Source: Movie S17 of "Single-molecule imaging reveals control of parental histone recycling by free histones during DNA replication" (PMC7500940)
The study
The authors put fluorescent nucleosomes (recombinant Xenopus histones) sparsely on lambda phage DNA, tether each molecule at both ends to the glass of a flow cell, stretched to about 70% of full length, and replicate it in nucleus-free Xenopus laevis egg extracts. They film forks meeting nucleosomes by TIRF microscopy. No cells are present.

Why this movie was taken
It is one of a series of example fork-nucleosome encounters, each on one DNA molecule. Yellow is the dye-labelled histone in the nucleosomes (H4-E63C with Alexa Fluor 647 in the sibling movies; the full legend of this one was not available). Red is Fen1-KikGR, which decorates replicated DNA (replication bubbles). New origin firing was limited with the Cdk2 inhibitor p27Kip. Single merged panel, 35 frames, normally 1 min apart; start time not known. The white bar is probably 2 µm, as in the sibling movies.

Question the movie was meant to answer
What happens to the histone signal and to the tip of the growing replication bubble when they meet, and afterwards?

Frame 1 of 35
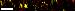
The system is one lambda DNA molecule, held at both ends and carrying a few nucleosomes with dye-labelled histone, bathed in egg extract that supplies the whole replication machinery. The extract also assembles unlabelled nucleosomes from its own histones, so the DNA between the visible foci should not be taken as bare. In such extracts, licensed origins fire and CMG helicases unwind the DNA outward in both directions, while polymerases copy both strands. Fen1-KikGR binds the replicated DNA, so each bubble should appear as a lengthening tract with a fork at each tip. p27Kip limits further firing, leaving a few forks to travel far enough to meet a labelled nucleosome. A fork must disrupt that nucleosome, and its parental histones may then be passed to a daughter strand, pushed or slid ahead, or lost to the extract. The fork itself may stall or pass through (PMC8056035).

At this point the nucleosomes are in place but no fork has evidently reached them. Two bright, neighbouring histone foci stand out, about 0.8 µm apart if the bar is 2 µm, or roughly 3 kb at this stretch. Each may hold more than one histone. The Fen1-KikGR signal is only faint and scattered, with no continuous tract, so replication has either not started here or made bubbles too small to detect. The weaker specks are probably background or free protein.

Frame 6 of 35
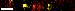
Replication has probably started between two nucleosome sites. Fen1-KikGR, which first appears only as a passing patch near the left-hand histone, forms a denser tract about halfway along the DNA in the last two frames. That tract now spans roughly 1.5 µm, or about 6 kb at this stretch, as expected if CMG helicases have moved apart from an origin and polymerases are copying the DNA behind them. Two frames are too few to measure fork speed, and free or briefly bound Fen1 could give some of this signal.

Labelled histone now flanks the tract on both sides, with nearly 1 µm of unreplicated DNA on either side, so neither fork has clearly reached a nucleosome. The right-hand focus is weak but has kept its place in every frame since the second, as a DNA-bound histone should. The left-hand signal alternates between the two places of the close pair seen at the start: the outer place is lit in frames 2 to 4, both are faint in frame 5, and the inner one is bright in frame 6. Two neighbouring nucleosomes whose dyes blink separately would explain this more simply than one nucleosome sliding back and forth, although DNA motion and noise could contribute.

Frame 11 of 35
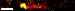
The bubble is now clearly growing, and its two forks close on labelled histone at almost the same time. The Fen1-KikGR tract persists and lengthens from about 1.5 to 3.4 µm (roughly 14 kb), which makes passing Fen1 an unlikely source. Its left edge advances about 1 µm in five minutes, or some 0.8 kb/min, plausible for CMG-driven forks in extract. The apparent shortening at frame 10 is brief and probably reflects weak Fen1 signal.

The left histone stays bright and near its original place while the gap closes, so the fork came to it. Its signal is broad, as expected if both members of the close pair are lit. By frame 11 histone and Fen1 touch, but optical blur could still hide about 1 kb of unreplicated DNA. Whether the histone will be pushed, transferred or lost remains open.

The right-hand histone is weak but stays in place through frame 10, shifting only about 0.3 µm toward the bubble, and is gone in frame 11. In that same frame the rightward Fen1 edge comes within about 0.2 µm of its last position. Loss just as a fork arrives fits eviction. A signal this weak may be a single dye, however, so bleaching or spontaneous loss at that moment cannot be excluded.

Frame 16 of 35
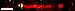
The leftward fork seems to hesitate at the nucleosomes, then moves on with histone still at its tip. From frames 11 to 14 the Fen1-KikGR edge makes no outward progress, and in the last two frames it advances about 0.5 µm (roughly 2 kb). The histone moves outward by a similar distance, keeping just ahead of replicated DNA instead of being left inside the bubble or lost.

The broad histone signal narrows to its inner part in frames 13 and 14, so its outer member probably went dark while the one next to the fork stayed. In frame 16 two spots are resolved, about 0.4 µm apart, so the fork is probably pressing on a close pair. Pushing of histone along unreplicated DNA, or repeated release and recapture just ahead of the replisome, would both fit. The outer spot does not touch the fork yet lies well beyond its old place, so outward movement of the DNA itself could also explain part of the shift; two frames of advance are not proof.

The opposite fork extends by about 1 µm overall, through the place where the right-hand histone sat, and no histone signal reappears there. This takes the main bubble to about 5 µm, or 21 kb. Beyond it, a separate Fen1 focus appears only in frame 16, perhaps a late origin or transient Fen1 binding.

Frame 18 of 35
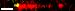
The leftward fork advances in one large step, and the histone pair keeps its place ahead of it. The Fen1-KikGR edge moves outward by about 0.8 µm in the first minute and very little in the second, while the histone shifts about 0.6 µm in the same direction. The first step, roughly 3 kb, is faster than this fork's earlier 0.8 kb/min, so DNA slack or patchy Fen1 binding probably adds to real synthesis. A drift of the whole molecule is unlikely, because the far Fen1 focus stays in place.

In frame 18 a bright inner spot touches the replicated DNA and a fainter one lies about 0.5 µm further out. Both are displaced outward from where they were in frame 16. A fork pushing only the inner nucleosome would not move the outer one 2 kb ahead of it, so part of the step is probably movement of the DNA. In the sibling eviction movie, a labelled histone also moves outward by about 0.7 µm while the fork is still more than 1 µm away. Sliding ahead of CMG, release and recapture, and retention by the replisome remain possible for the inner histone.

The far focus persists without growing, making brief Fen1 binding less likely; a small second bubble is possible. The right half of the main bubble looks patchy in frame 18, probably reflecting lower Fen1 occupancy, since copied DNA does not revert.

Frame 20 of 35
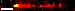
The histone most likely stays at the leftward fork throughout, despite almost vanishing in frame 19. Only a faint spot remains then, about 0.4 µm beyond the Fen1-KikGR edge, where the outer member of the pair sat. In frame 20 both members are lit again in their earlier places, so the inner one probably blinked. Eviction followed by capture of a new labelled histone at that spot is much less likely, although one-minute sampling cannot exclude brief release and recapture. With the inner histone dark, the Fen1-KikGR edge reaches close to its usual position, so the two are within about the optical blur. Net outward movement is only 0.1–0.2 µm, too little to call continued pushing.

The opposite fork probably keeps copying DNA. Its edge has moved about 0.7 µm (3 kb) toward the far Fen1 focus since it was last clear in frame 17, narrowing the gap to about 0.5 µm, while that focus neither grows nor moves clearly. The nearly continuous tract in frame 19, patchy again by frame 20, supports fluctuating Fen1 occupancy along a copied stretch now about 6.5 µm, or 27 kb.

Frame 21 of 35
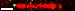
Parental histone still sits just ahead of the leftward fork, but only the outer member of the pair is visible. A small spot remains exactly where the lone faint spot was in frame 19, and the brighter inner part has gone. The 0.3 µm shift of the overall centre therefore reports a missing inner signal, not pushing. The inner histone may have been evicted, or left on a daughter strand and bleached. Since it disappeared and recovered two frames ago, blinking is at least as likely. The Fen1-KikGR edge appears at most 0.2 µm further out, and the larger histone signal may have hidden that much of it before, so new synthesis at this tip is not shown.

Fen1 again fills most of the tract, including the half that was patchy, as expected if Fen1 occupancy fluctuates on DNA already copied. The opposite fork gains about 0.1 µm. The far focus stays in place, and a dip in Fen1 still separates it from the bubble, but the gap has narrowed to about the optical limit, so whether copied DNA already joins them cannot be resolved.

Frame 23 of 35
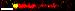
Parental histone is still held at the leftward fork, and the return of the inner spot makes lasting loss of that histone unlikely. In frame 22 a faint outer spot and a bright inner one are resolved about 0.5 µm apart, and by frame 23 the two merge into one large, strong focus. Blinking or flicker explains the earlier disappearance better than partial eviction.

The fork makes no net progress here. The outer spot stays where it was in frame 21, so the swing of the overall centre, about 0.5 µm inward and most of the way back, comes from the inner spot reappearing and the outer one brightening rather than from histone moving. The visible Fen1-KikGR edge retreats by about 0.3 µm. Since copied DNA is not uncopied, this probably reflects overlap with the returning histone signal, perhaps with some DNA slack. The pair's steady place beside the tip fits histone kept close to a stopped fork.

In frame 23, Fen1 weakens across the half of the tract near the opposite fork, and the far focus disappears. Fen1 unbinding or locally weaker TIRF excitation could cause both. The loss makes a second bubble less certain, and the opposite fork's position is now unclear.

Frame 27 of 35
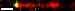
The leftward fork seems to be paused, with parental histone still held at its tip. The Fen1-KikGR edge there stays put for all four minutes and lies where it was in frame 18, so this fork has made no net progress for about nine minutes. The histone, after dimming in frame 25, is bright again in frames 26 and 27, so this looks like blinking rather than eviction. Its centre settles about 0.2 µm inward as the outer part of the signal dims, so neither transfer onto replicated DNA nor backward movement is shown. The histone may be blocking CMG, but the fork could equally be short of slack DNA or near the tether.

Fen1 returns strongly to the half near the opposite fork while thinning in the middle. That supports shifting Fen1 occupancy on copied DNA, spanning about 7 µm, or 29 kb. The opposite fork's edge lies some 0.3–0.6 µm (1–2.5 kb) further out than in frame 24, although the brighter Fen1 exaggerates the gain, and it now reaches close to the former far focus. Fork and focus may have merged there, but the merger was not resolved. A faint patch farther out appears only in frame 27, too briefly to call a new bubble.

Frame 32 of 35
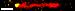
Both ends of the bubble now look stalled, with parental histone retained at the leftward one. Its centre wanders by only about 0.1 µm, and the Fen1-KikGR edge beside it makes no outward progress, so this fork has gained nothing net for about 14 minutes, since frame 18. At its earlier 0.8 kb/min, five minutes should have added about 1 µm. The histone brightens in frame 31 and shrinks again, within its usual flicker, and no lasting histone signal appears on the copied DNA, so transfer or loss is not supported.

The opposite edge, with no labelled nucleosome beside it, also holds within about 0.1–0.2 µm. The labelled histone may block one fork, and an unlabelled nucleosome assembled by the extract could block the other without being seen. A shared cause, such as DNA tension, torsion or fading extract activity, could instead stop both.

Fen1 thins mid-bubble in frames 29 and 30, then spans it by frame 32, again fitting variable occupancy on copied DNA. The faint patch farther out did not persist, so it was not a new bubble.

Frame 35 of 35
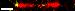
The bubble remains stalled to the end of the movie, with parental histone still at its leftward fork. The histone's centre ends within about 0.1 µm of where it was, and its signal broadens and brightens in frame 34 before falling again, within its usual flicker, so neither pushing nor eviction is evident. That fork has now made no net progress for about 17 minutes. The opposite edge also holds, leaving a tract near 7 µm, or 29 kb. A cause shared by both forks therefore remains possible, as does an unseen, unlabelled nucleosome at the opposite one.

Fen1 thins across the middle of the tract but stays strong at both ends. The middle was probably copied first, so it may carry fewer Okazaki flaps for Fen1 to bind. Against this, similar thinning has reversed before, and bubbles in the sibling movies generally do not show so strong a central gap, so uneven Fen1 binding or illumination on this molecule is at least as likely.

Overall, the fork met this histone pair near frame 11, paused, moved outward with it until about frame 18, then stopped. No lasting histone signal appeared inside the bubble. Sliding or local release and recapture fits, with some DNA movement probably added, but one-minute sampling and optical blur cannot separate them, or exclude short-range transfer behind the fork.

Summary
Egg extract replicates one tethered lambda DNA carrying sparse labelled nucleosomes, probably with unlabelled ones added by the extract. CMG helicases presumably drive two forks apart, while Fen1-KikGR marks the copied DNA behind them. Taking frame 1 as time zero, only histone foci stand out at first. A Fen1 tract appears by about 4–5 min, probably from one origin, and reaches roughly 3.4 µm (14 kb) by 10 min. The weak right-hand histone stays in place until 9 min and is gone at 10 min, as the rightward fork comes within about 0.2 µm of it.

The leftward fork reaches the other histone, probably a close pair of nucleosomes, at about 10 min. It hesitates for some 3 min, then advances from about 13 to 17 min with histone at its tip. That histone ends about 1.2 µm, or 5 kb, beyond its position at contact. From roughly 17 min this fork makes no lasting progress. The opposite edge gains little after about 26 min, leaving a tract near 7 µm (29 kb). Histone flickers and Fen1 thins and refills along the tract, but neither change amounts to lasting loss.

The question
The movie shows two encounters with different outcomes, and answers only partly. At the leftward fork, the tip pauses after contact near frame 11, then advances with histone just outside it (frames 14–18). Histone remains there through frame 35, while the fork stalls. Recovery after dimming (frames 19–20, 21–23 and 25–27) argues against permanent eviction. No lasting histone focus appears inside the bubble, although transferred histone is visible inside copied DNA in the sibling transfer movie. Retention at the fork, by sliding or repeated local release and recapture, fits best. The outer member of the pair, about 0.5 µm ahead of the inner one, moves outward too, so DNA movement probably contributes. Blur of about 1 kb could hide transfer just behind the fork. The movie does not show that histone causes the stall.

At the rightward fork, histone disappears between frames 10 and 11 as the fork arrives, and the bubble then grows through the site with no histone on it. This fits eviction, but bleaching of a weak signal, perhaps one dye, cannot be excluded, and contact was not resolved.

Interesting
1. Both bubble ends stop extending, the leftward at about 17 min and the other at about 26 min, although only one carries labelled histone. DNA tension, torsion or fading extract could stop both; nucleosome assembly takes up slack on doubly tethered DNA in these extracts (PMC8056035). Labelled histone could block one fork and an unseen, unlabelled nucleosome the other. Confidence is moderate that both stop, low about the cause. Vary DNA extension, nick the DNA, add fresh extract, or deplete free histones.

2. Fen1 is strongest toward both ends late on, perhaps because newer DNA carries more unprocessed Okazaki flaps. Confidence is low, since thinning has reversed before, bubbles in five sibling movies show a weaker central gap or none, and uneven TIRF excitation could mimic it. Pulse-label nascent DNA alongside Fen1, or inhibit ligation, which should keep Fen1 high in the middle.

3. The opposite edge ends close to where a separate Fen1 focus sat in frames 16–22. The fork may have merged with a small second bubble, or stopped at a damaged or protein-bound site that recruited Fen1. Confidence is low. Image CMG and nascent DNA faster: a second bubble should contain new DNA and two helicases; a damage site should not.

